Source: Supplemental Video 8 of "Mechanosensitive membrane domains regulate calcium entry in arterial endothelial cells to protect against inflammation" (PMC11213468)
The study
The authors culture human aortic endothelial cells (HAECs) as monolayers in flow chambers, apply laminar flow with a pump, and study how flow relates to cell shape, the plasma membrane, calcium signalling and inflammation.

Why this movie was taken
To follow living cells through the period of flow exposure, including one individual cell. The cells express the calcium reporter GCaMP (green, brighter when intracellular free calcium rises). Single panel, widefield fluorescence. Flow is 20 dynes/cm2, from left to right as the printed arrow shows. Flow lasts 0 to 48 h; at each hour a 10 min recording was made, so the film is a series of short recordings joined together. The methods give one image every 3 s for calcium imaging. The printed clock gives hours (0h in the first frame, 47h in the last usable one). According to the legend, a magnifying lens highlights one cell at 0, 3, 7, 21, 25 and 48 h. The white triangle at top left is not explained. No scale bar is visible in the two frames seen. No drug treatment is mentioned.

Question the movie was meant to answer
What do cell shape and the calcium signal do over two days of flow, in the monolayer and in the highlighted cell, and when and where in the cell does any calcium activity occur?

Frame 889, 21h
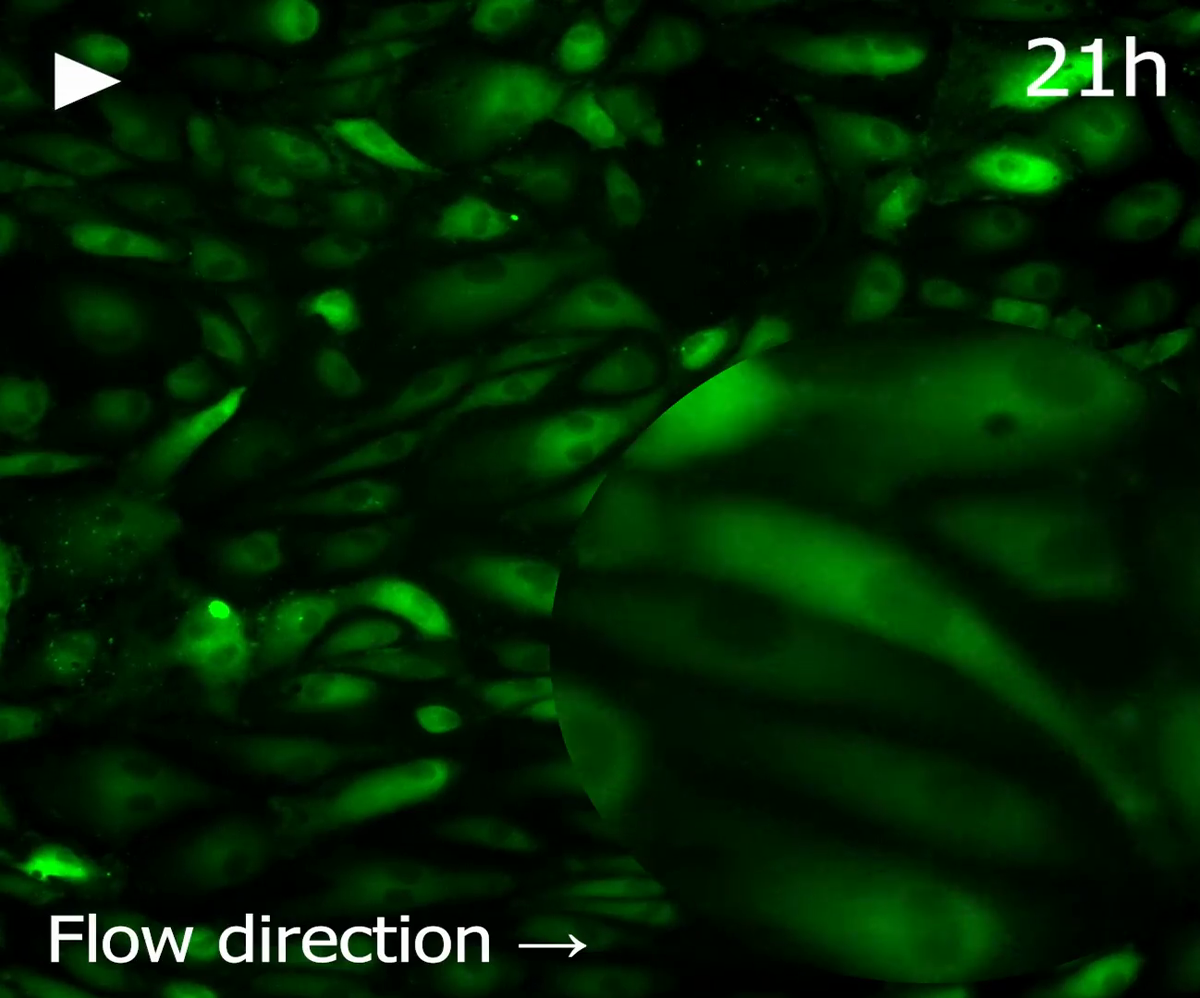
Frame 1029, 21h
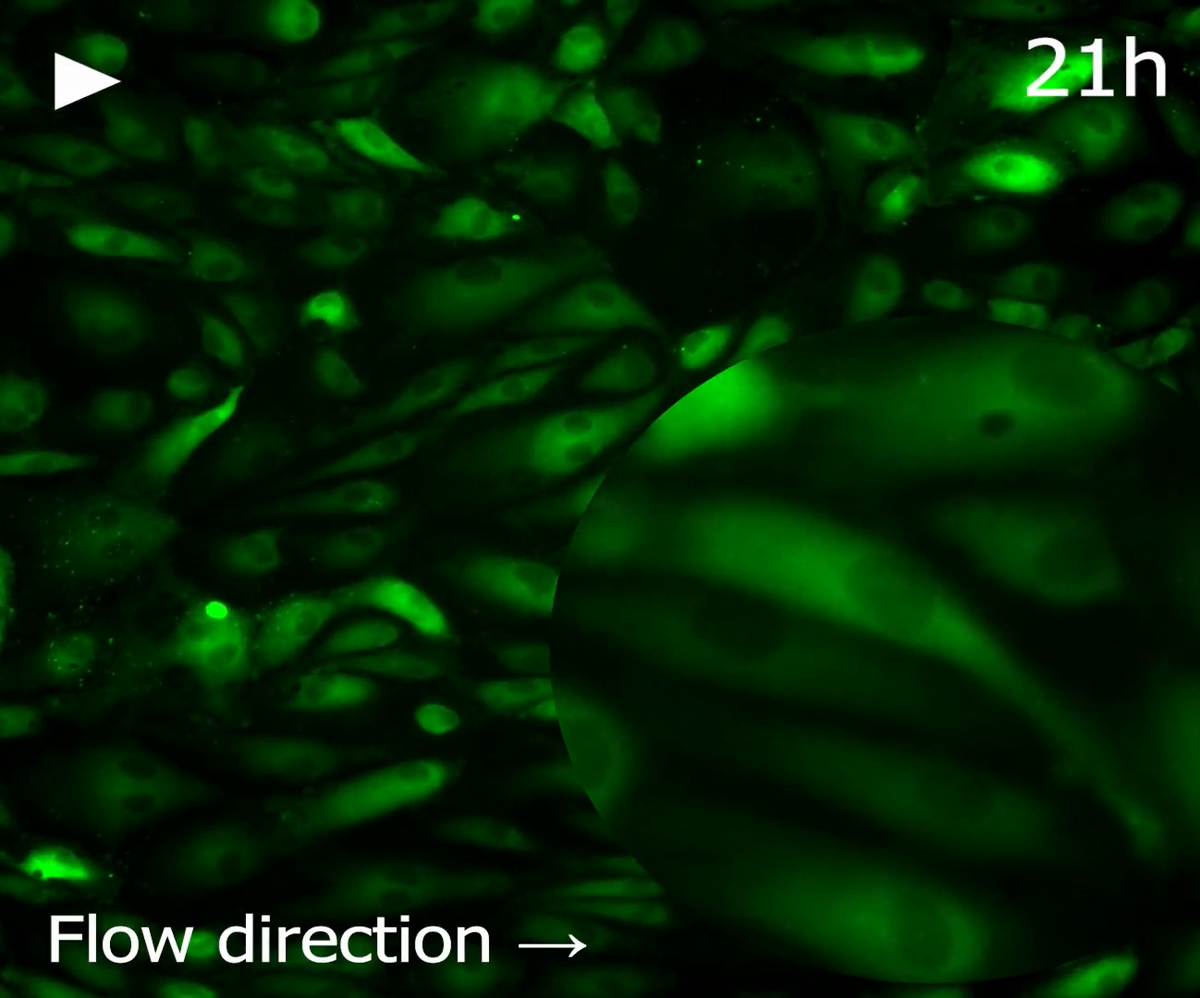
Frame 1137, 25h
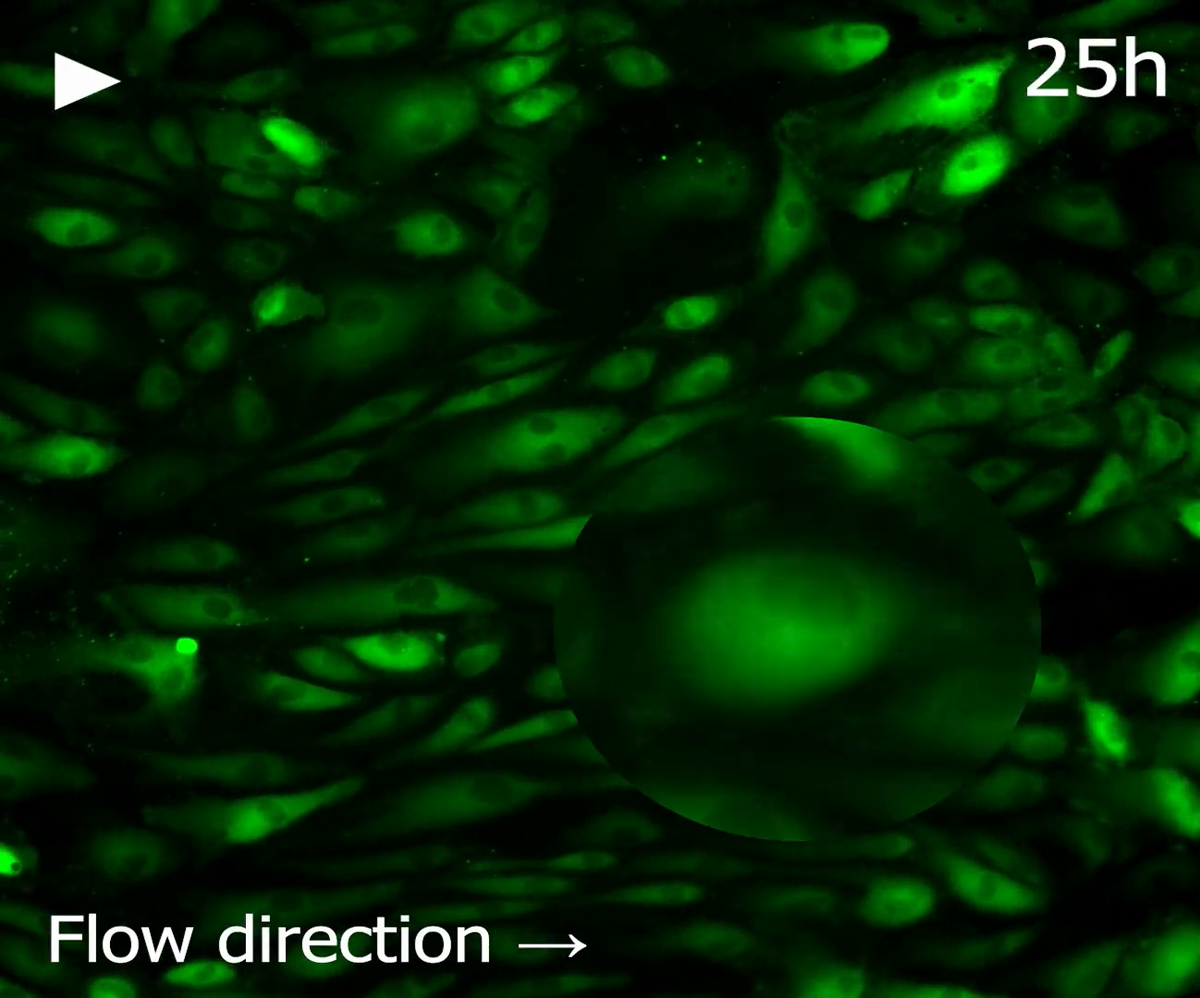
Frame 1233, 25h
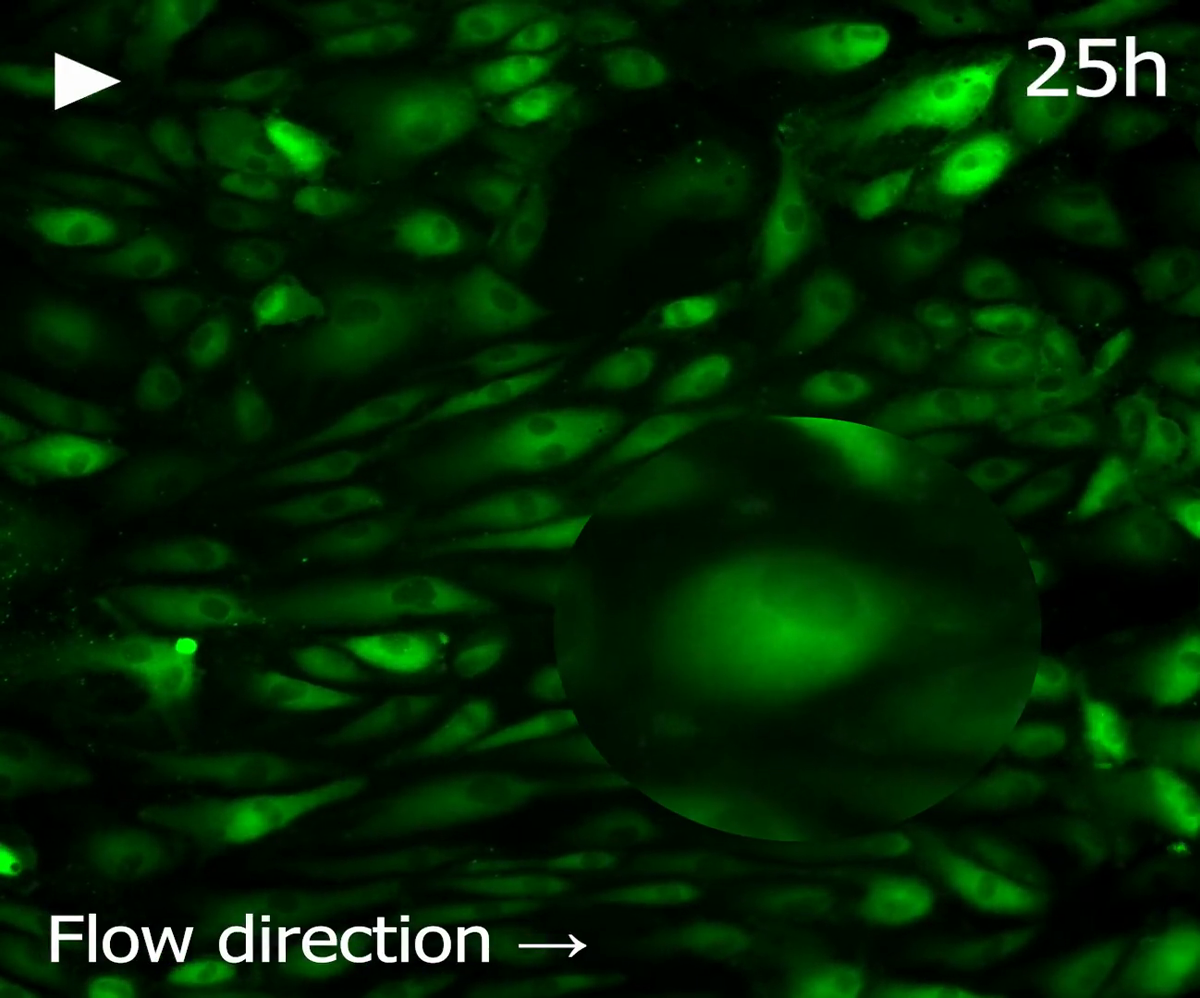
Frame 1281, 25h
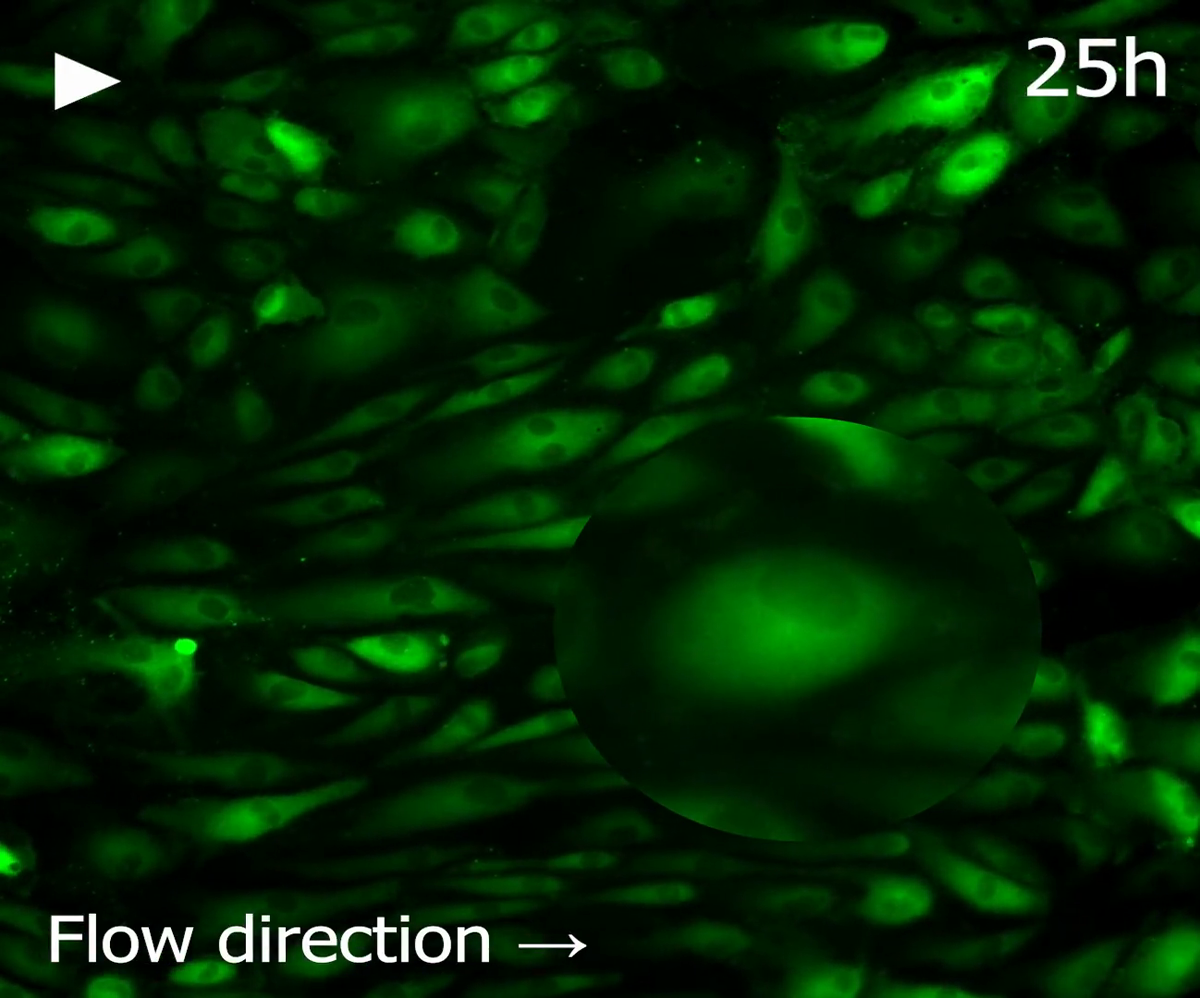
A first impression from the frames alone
Brief calcium rises become confined to the trailing end of cells that migrate against flow. Seen: from 21 h, GCaMP brightens at one end of elongated cells, mostly the downstream end, for one or two samples while the body stays level, and some ends fire repeatedly. Early clear transients (0-12 h) fill most or all of a cell. Most cells move upstream by then, so the firing end is also the rear. Known: in other work, shear-evoked calcium starts at caveolae-rich edges with ATP release (PMC6297820). Inference: a lasting calcium domain forms at the rear during flow adaptation. It could come from rear membrane composition or tension, from geometry (a thin tail has little volume), or from both.

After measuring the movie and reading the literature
Some aligned vessel-lining cells flash calcium downstream
In one human artery-lining cell magnified in this movie, brief calcium flashes appear at the downstream tip when the cell is stretched along the flow (2 of 2 recordings), which is the source paper's own result for this very cell; the only addition here is that the cell sheet is then creeping upstream, and whether being the rear matters is untested.

Endothelial cells under steady laminar flow stretch along the stream. The first reader noticed that late in this two-day movie calcium flashes sit at one tip, mostly downstream, in cells that are crawling upstream, so that the firing end is the rear.

Two tests the general claim needs did not succeed. The first is which end fires across many cells. Tips overlap in widefield. Event-centred profiles did not beat the null at 9 sites here or 50 in Video 7, and the rise itself leaned downstream of the event centre, which is not what a tip feeding back into its body would give. Mirrored crops of Video 1 gave 7 of 11 downstream, chance level. The second is whether the firing end follows migration or flow. It cannot be run: at most 5% of patches move downstream after 14 h.

What is seen is narrower. The magnified cell fires at its downstream tip in both recordings in which it is elongated, 21 h and 47 h. Small events recur at fixed spots: 13 events at 8 sites at 47 h, three repeating, and 21-29 per 10 min in Video 7. At 21 h outside the lens there were seven and none repeated. The early shift from whole-cell to tip events is only suggestive.

The sheet does move upstream from about 14 h, 4-6 half-resolution pixels per hour in both movies. Small spots staying in place over an hour argue against stage drift, though I did not prove what they are.

In Video 10, one cell's downstream region flashes six times under flow, never in static medium and three times on re-flow; the upstream region is silent. The mid-body also rises five times under flow, so confinement is not strict, and the image dims in static. For this cell, flow is needed. Statically elongated cells do not oscillate in the paper's trace. The caveolin-1/TRPV4 mechanism is the paper's; I did not test it.

The source paper reports the downstream localisation and its link to elongation, scores 71-80.5% of active cells downstream, and plots this same cell at the same hours (Supp Fig 3E). I did not find upstream migration, or a link from it to the firing end, in the passages read; Figs 1, 5-10 and Supp Fig 4 stayed unopened. Polarity and movement against flow are known, as are caveolae at the rear of migrating cells. So this is the paper's own result, with 'trailing' as an untested rewording of 'downstream', and I score it low.

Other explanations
1) Rear-of-migration domain as the cause rather than flow direction (about 10%). For: the sheet moves upstream after about 14 h; caveolae gather at the rear of migrating RPE1 cells. Against: flashes stop in static medium in 1 of 1 cell, so a rear alone is not sufficient. Needed test, not possible here: cells moving downstream while aligned (1-5% of late patches). 
2) Geometry, a thin tail showing equal entry more strongly (contributes, about 25%; alone, under 10%). For: many events sit in thin tips. Against: statically elongated cells show no oscillation (Fig 4D, one trace); Video 11 gave 3 weak detections, but the detector also missed real flashes in Video 10, so this is weak. Needed test, not available: a volume marker. 
3) Artefact of movement, focus or overlapping cells (under 10% for repeated short events). Against: within-run shift 0.3 px or less; upstream region and background do not flash with the tip in Video 10. For: some detections are debris, text or edge movement. 
4) Stage drift instead of migration (about 10%). Against: spots registered at zero over one hour. For: spot identity not proven.

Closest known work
PMC11213468 (source paper, opened): same cell, movie, downstream localisation, timing and a mechanism. Left as new: only that the sheet moves upstream at the time, so that the firing end is also the rear; this is a co-occurrence, not a tested link. PMC11509677 (opened by keyword): caveolae at the rear of migrating RPE1 cells; no flow, and no calcium event in the passages seen. PMC3798183 (opened by keyword): confluent endothelial cells polarise against flow; no calcium domain in the passages seen. Abstracts only: PMC13731646 (collective endothelial migration against flow), PMC4798962 (migration against flow), PMC6297820 (shear, ATP release in caveolae, calcium influx).

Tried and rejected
Event-centred profiles: no better than null, and the rise was skewed downstream of the event centre, unexpected for a downstream tip. Mirrored-crop scoring: 7 of 11, chance level. Event detector on Video 10: 0 events in all nine blocks although flashes are plain in region traces, so its zeros were discarded and its low count in Video 11 is weak. Video 1 at full size ran out of memory. Rear versus downstream in downstream-moving cells: too few after alignment.

